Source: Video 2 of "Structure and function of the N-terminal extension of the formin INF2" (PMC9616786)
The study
The authors examine the short N-terminal extension of INF2, a formin (actin-polymerizing protein), and test its role in INF2 activity and in cell responses to calcium, using cultured canine kidney epithelial (MDCK II) cells in which INF2 is knocked out (KO).

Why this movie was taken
It is a rescue experiment. All cells are live INF2 KO cells stably expressing GFP-MRTF-A, a fluorescent version of a transcriptional cofactor that binds monomeric actin; only this GFP signal is shown (grey, brighter means more GFP-MRTF-A). Three panels, labelled in the frames: left, INF2 KO; middle, KO plus normal INF2; right, KO plus INF2 W11L14L18A, with three residues of the N-terminal extension changed to alanine. The added INF2 proteins carry mCherry (not shown). At time 0 the calcium ionophore A23187 (8 µM) is added to raise intracellular calcium. Spinning-disk microscopy, 60x objective, 37 °C. The printed clock runs from -2.0 to 5.5 min over 16 frames, about 0.5 min apart. No scale bar in the frames.

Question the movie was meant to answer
Does the distribution of GFP-MRTF-A within the cell change after ionophore treatment, and does this differ between the three conditions?

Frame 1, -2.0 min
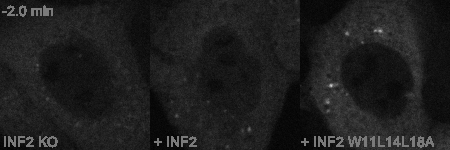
MRTF-A acts as the cell's gauge of free actin. In other cell types, monomeric actin binds its RPEL motifs, masking its nuclear import signal and favouring Crm1-dependent export, so it shuttles but sits mostly in the cytoplasm (PMC4963197). When filaments assemble and use up monomers, MRTF-A is released, builds up in the nucleus and co-activates SRF target genes, many of them cytoskeletal. INF2 can drive such assembly: in other mammalian cells, raised calcium makes it trigger a rapid, transient burst of actin polymerization at the ER and around the nucleus (PMC5140269). The three residues changed to alanine belong to the site in INF2 that binds the calcium sensors calmodulin and centrin (PMC11589041). Ionophore will therefore test whether calcium can reach MRTF-A through INF2, and whether that needs this sensor site.

Two minutes before the ionophore, all three cells are at rest, with GFP-MRTF-A largely cytoplasmic and the nucleus dimmer, which fits a plentiful monomer pool. Darker patches inside the nuclei are probably nucleoli that exclude the protein. Exclusion is sharpest in the mutant-expressing cell and shallowest in the cell with normal INF2, whose nucleus has about half its cytoplasmic signal. The KO cell is about as dim yet excludes more, so dimness is a poor explanation; a slightly smaller free-monomer pool or ordinary cell-to-cell variation could account for it. The mutant cell is the brightest, probably reflecting reporter expression, so each nucleus should be judged against its own cytoplasm. The cytoplasmic puncta, most prominent in that cell, may be aggregates or vesicles, and small dark holes beside them may be vacuoles or vesicles that lack the reporter; the identity of both is unknown.

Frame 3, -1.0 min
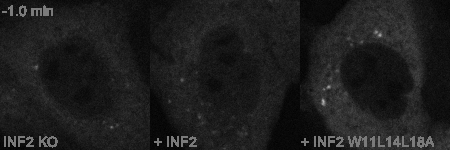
MRTF-A stays at its resting distribution in all three cells: over this minute before ionophore, no nucleus visibly gains GFP-MRTF-A relative to its own cytoplasm. If the protein is shuttling here as it does in other cells, import and export are balanced, with no sign that the monomer pool is being drawn down. This stable baseline means that a later nuclear rise could not be put down to slow drift or to imaging alone. The shallower exclusion in the cell with normal INF2 also persists, so it is not a momentary fluctuation, though its cause remains open.

What does move is the cytoplasmic puncta. In the mutant-expressing cell they shift, and neighbours draw together or separate, within half a minute while the nucleus holds still. Such mobility leans toward vesicles or other transported organelles over fixed aggregates, although some may simply be passing through the thin optical section. Their movement, already under way without added calcium, should not be read as a response.

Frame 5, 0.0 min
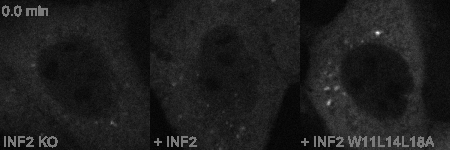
MRTF-A is still at its resting balance as the ionophore goes in: in all three cells the nucleus stays dimmer than its own cytoplasm, with no visible gain since the last note. That makes this the reference point for each cell. A23187 has to carry calcium across membranes, INF2 has to respond, and MRTF-A has to lose its actin and be imported, so an unchanged nucleus at time zero says nothing yet about whether any of the cells can respond.

The puncta behave less uniformly than the earlier note implied. In the mutant-expressing cell, two neighbours above the nucleus become one brighter spot by -0.5 min, which then stays put, while the group beside the nucleus keeps rearranging. The pair may have fused or clustered, or may simply overlap below the resolution of the microscope. Either way, it happened before the ionophore, so it is not a calcium response.

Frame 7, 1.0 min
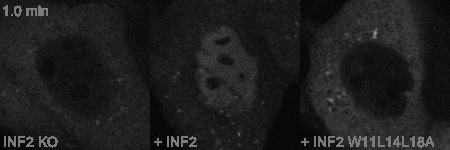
MRTF-A is moving into the nucleus, but only in the cell with normal INF2. By 0.5 min its nucleus has caught up with the cytoplasm, and by 1.0 min it is more than twice as bright while the cytoplasm has dimmed. That reciprocal change points to existing protein relocating, since new synthesis would be too slow and would not drain the cytoplasm. Calcium-activated INF2 has probably pulled monomers into filaments, freeing MRTF-A from actin so that import rises and export falls, although actin itself is not imaged. In MCF-7 cells, MRTF-A likewise enters the nucleus within a minute of calcium influx, and in HeLa cells INF2 knock-down blocks its entry (PMC5140269). The dark intranuclear patches stay empty and sharpen as the nucleoplasm fills, supporting their reading as nucleoli. Oblique dark clefts also cross this nucleus by 1.0 min, probably folds of the envelope; no matching lines were visible before ionophore, but the dim nucleus gave little contrast.

In the KO and mutant-expressing cells, the nuclei stay dimmer than their cytoplasm, with no change in either compartment. This fits a response that needs INF2 and its calcium-sensor site, but it is one cell each, and a delayed response remains possible. The small dark holes among the mutant cell's puncta were already there before ionophore, so they are not a sign of calcium-driven vesicle swelling.

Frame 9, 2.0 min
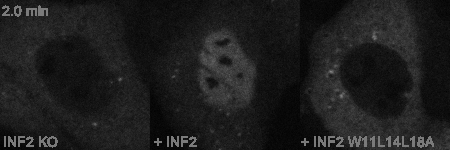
MRTF-A keeps gathering in the nucleus of the cell with normal INF2, so import still outpaces export two minutes after ionophore. Its nuclear signal is now nearly four times the resting level, but the gain has slowed since 1.5 min. The cytoplasm has lost part of its diffuse pool, not all of it: half or more of the resting signal remains in most places. Some MRTF-A is probably still actin-bound or leaving as fast as it enters. Fewer puncta are visible than at time zero, but several persist, suggesting that they hold GFP-MRTF-A, or GFP signal, that does not exchange freely.

This nucleus covers about a tenth less area than at 1.0 min, and the oblique clefts stand out along one side. Perinuclear actin assembled by INF2 could be squeezing or folding the envelope, but calcium-driven volume change or a focus shift could look the same.

The KO and mutant-expressing nuclei still exclude MRTF-A, making a response merely delayed by a minute less likely. In the mutant cell, the two puncta that had merged before ionophore draw out into a line of separable spots by 1.5 min, which favours clustering or overlap over true fusion.

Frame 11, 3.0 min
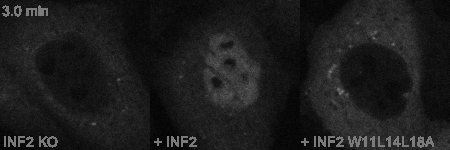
MRTF-A has reached a plateau in the nucleus of the cell with normal INF2. Averaged over the whole nucleus, its signal is unchanged from 2.0 to 3.0 min; the upper part dims slightly while the lower part brightens, so there is no net loss to suggest export. The cytoplasm beside the nucleus does brighten, which lowers the nucleus-to-cytoplasm contrast, but the outer cytoplasm dims over the same minute. Cytoplasm gathering around the nucleus as the cell changes shape, or a different optical plane, explains this better than MRTF-A leaving. Import and export are therefore probably close to balance, with too few monomers returned to recapture the protein.

The cell itself is moving or changing shape: between 2.5 and 3.0 min the nucleus and its nucleoli shift together, and the cell edges move the same way by unequal amounts. The nucleus remains smaller in area than at 1.0 min, the smallest nucleolus blurs and most cytoplasmic puncta fade from view. Calcium-driven contraction or rounding could do this, although stage movement and focus may contribute.

The KO and mutant-expressing nuclei still exclude MRTF-A, so neither has shown even a late, weak version of the response.

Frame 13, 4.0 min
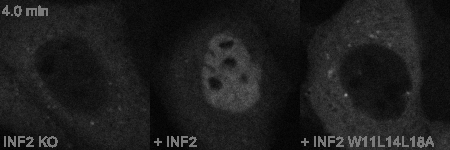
MRTF-A stays concentrated in the nucleus of the cell with normal INF2, and from 3.0 to 4.0 min its signal edges up slightly while the cytoplasm beside the nucleus holds level or falls a little. Import may still be narrowly ahead of export, or the nucleus may simply sit better in the optical plane; either way, there is no sign of MRTF-A leaving. In MDCK cells given another ionophore, the actin burst itself reverses within about two minutes, yet in MCF-7 cells MRTF-A stays nuclear for up to 30 min (PMC5140269). If the burst is as brief here, MRTF-A's location is probably outlasting it, because too few monomers have become available to drive visible export or because another step now retains the protein.

The same nucleus looks fuller and smoother by 4.0 min: its area has risen slightly from the low around 2.5 to 3.0 min, its oblique clefts are shorter and its nucleoli crisper. The envelope may be relaxing as the forces or volume change that folded it subside, but a different optical plane could also explain this.

The KO and mutant-expressing nuclei still exclude MRTF-A, while the mutant cell's puncta keep rearranging, which shows that trafficking continues without nuclear entry.

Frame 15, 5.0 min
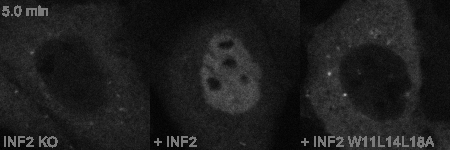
MRTF-A remains held in the nucleus of the cell with normal INF2 five minutes after ionophore. Its nuclear signal is level with 4.0 min and the cytoplasm shows no recovery, so there is no net export. The KO and mutant cells keep their own brightness throughout, so bleaching is not hiding a change. MRTF-A entered within about a minute but has stayed for several, so entry is fast and any reset is slow. Actin may still be holding too few free monomers to favour export, or rebinding and export may simply lag behind filament disassembly.

The nucleus keeps its fuller outline, but the oblique clefts are distinct again at 4.5 min and still present at 5.0 min. Recovery of nuclear area and loss of the folds therefore do not go together, which weakens the idea of a steadily relaxing envelope.

The KO and mutant-expressing cells still exclude MRTF-A from their nuclei. In the mutant cell, an elongated cluster beside the nucleus becomes one compact spot, resembling the pre-ionophore merging, so it need not be a calcium response.

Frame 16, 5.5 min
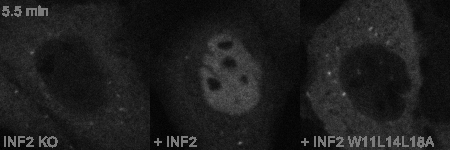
MRTF-A ends the movie still held in the nucleus of the cell with normal INF2, and still excluded from the mutant-expressing nucleus. The KO panel repeats its 5.0 min image here, so the KO cell's exclusion is documented only to 5.0 min. The INF2-expressing nucleus does not dim over this last half minute and the cytoplasm does not refill, so export has not visibly reset the system by 5.5 min. Probably too few actin monomers have been freed to recapture MRTF-A, though actin was not imaged.

Without INF2, or with the three sensor-site residues changed, ionophore never shifts that balance here. A failed calcium rise is an unlikely reason: in the study's companion movie of sister cells given the same ionophore, the calcium reporter brightens strongly within 0.5 min in both KO and mutant-expressing cells, yet only cells with normal INF2 form an actin rim around the nucleus. Those are different cells, however, and with mCherry-INF2 not shown, a low level of mutant protein remains possible.

In the mutant cell, the loose cluster of puncta above the nucleus regroups into two compact spots, continuing the pre-ionophore motion. Faint spots over its nucleus persist at 5.0 and 5.5 min without general nuclear filling; they may be puncta in envelope folds or just outside the focal plane.

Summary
MRTF-A shuttles between cytoplasm and nucleus, and in other cells actin monomers hold it mainly in the cytoplasm. Calcium-activated INF2 is known to assemble filaments, which should use up monomers and free MRTF-A for nuclear import. From -2.0 to 0.0 min, MRTF-A is steadily more cytoplasmic than nuclear in all three cells. After ionophore, only the cell with normal INF2 responds: its nucleus matches the cytoplasm by 0.5 min, is more than twice as bright by 1.0 min and reaches nearly four times its resting signal by 2.0 min while the cytoplasm partly drains. Existing protein has therefore relocated. The nuclear signal then stays on a plateau, edging up slightly by 4.0 min, with no net export through 5.5 min. The mutant-expressing nucleus excludes MRTF-A throughout, and the KO nucleus does so to 5.0 min, after which its panel repeats one image. The simplest reading is that calcium reaches MRTF-A through INF2 and the calmodulin- and centrin-binding residues of its N-terminal extension (PMC11589041), probably by monomer depletion, although neither calcium nor actin was imaged in these cells.

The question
Yes: GFP-MRTF-A moves from cytoplasm to nucleus after ionophore in the cell with normal INF2, but not in the KO or mutant-expressing cell. Comparing 0.0 with 1.0 and 2.0 min shows the switch, and 4.0 and 5.0 min show that it persists and that the other two cells do not respond late. The movie answers this clearly for these three cells. It supports the general conclusion only partly, with one cell per condition. The companion movie, in sister cells, shows calcium rising in KO and mutant cells too, but a perinuclear actin rim only with normal INF2, so a failure at the actin step is more likely than a failure of calcium entry. Mutant protein level is still not shown.

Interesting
1. MRTF-A enters within about a minute yet remains nuclear at 5.5 min. In MCF-7 cells it stays for up to 30 min, although the INF2 actin burst reverses within minutes (PMC5140269). Monomers may stay scarce, or rebinding and export may be slow. The retention is clear; its cause is unknown. Image F-actin and MRTF-A together for longer, and test leptomycin B, which blocks CRM1-dependent export.

2. The responding nucleus loses roughly 15% of its area between 1.0 and 2.5 min and then partly recovers, and oblique clefts cross it from 1.0 min onward. Perinuclear actin could be squeezing and folding the envelope, but the cell also shifts and changes shape, and focus may contribute. No clefts were visible before ionophore, though the dim nucleus gave little contrast. Confidence is low. Take z-stacks with envelope and actin markers, with and without latrunculin.

3. Some cytoplasmic puncta are still present in the responding cell at 2.0 min, but most fade by 3.0 min, while those in the KO and mutant cells remain. They may release MRTF-A late, or move out of the optical plane as the cell changes shape. In the mutant cell, puncta and nearby dark holes move and come and go even before ionophore, so this is not a calcium response. Confidence is moderate that the puncta disappear from view, low for identity and cause. Test with lysosome and endosome markers, FRAP, z-stacks and a GFP-only control.

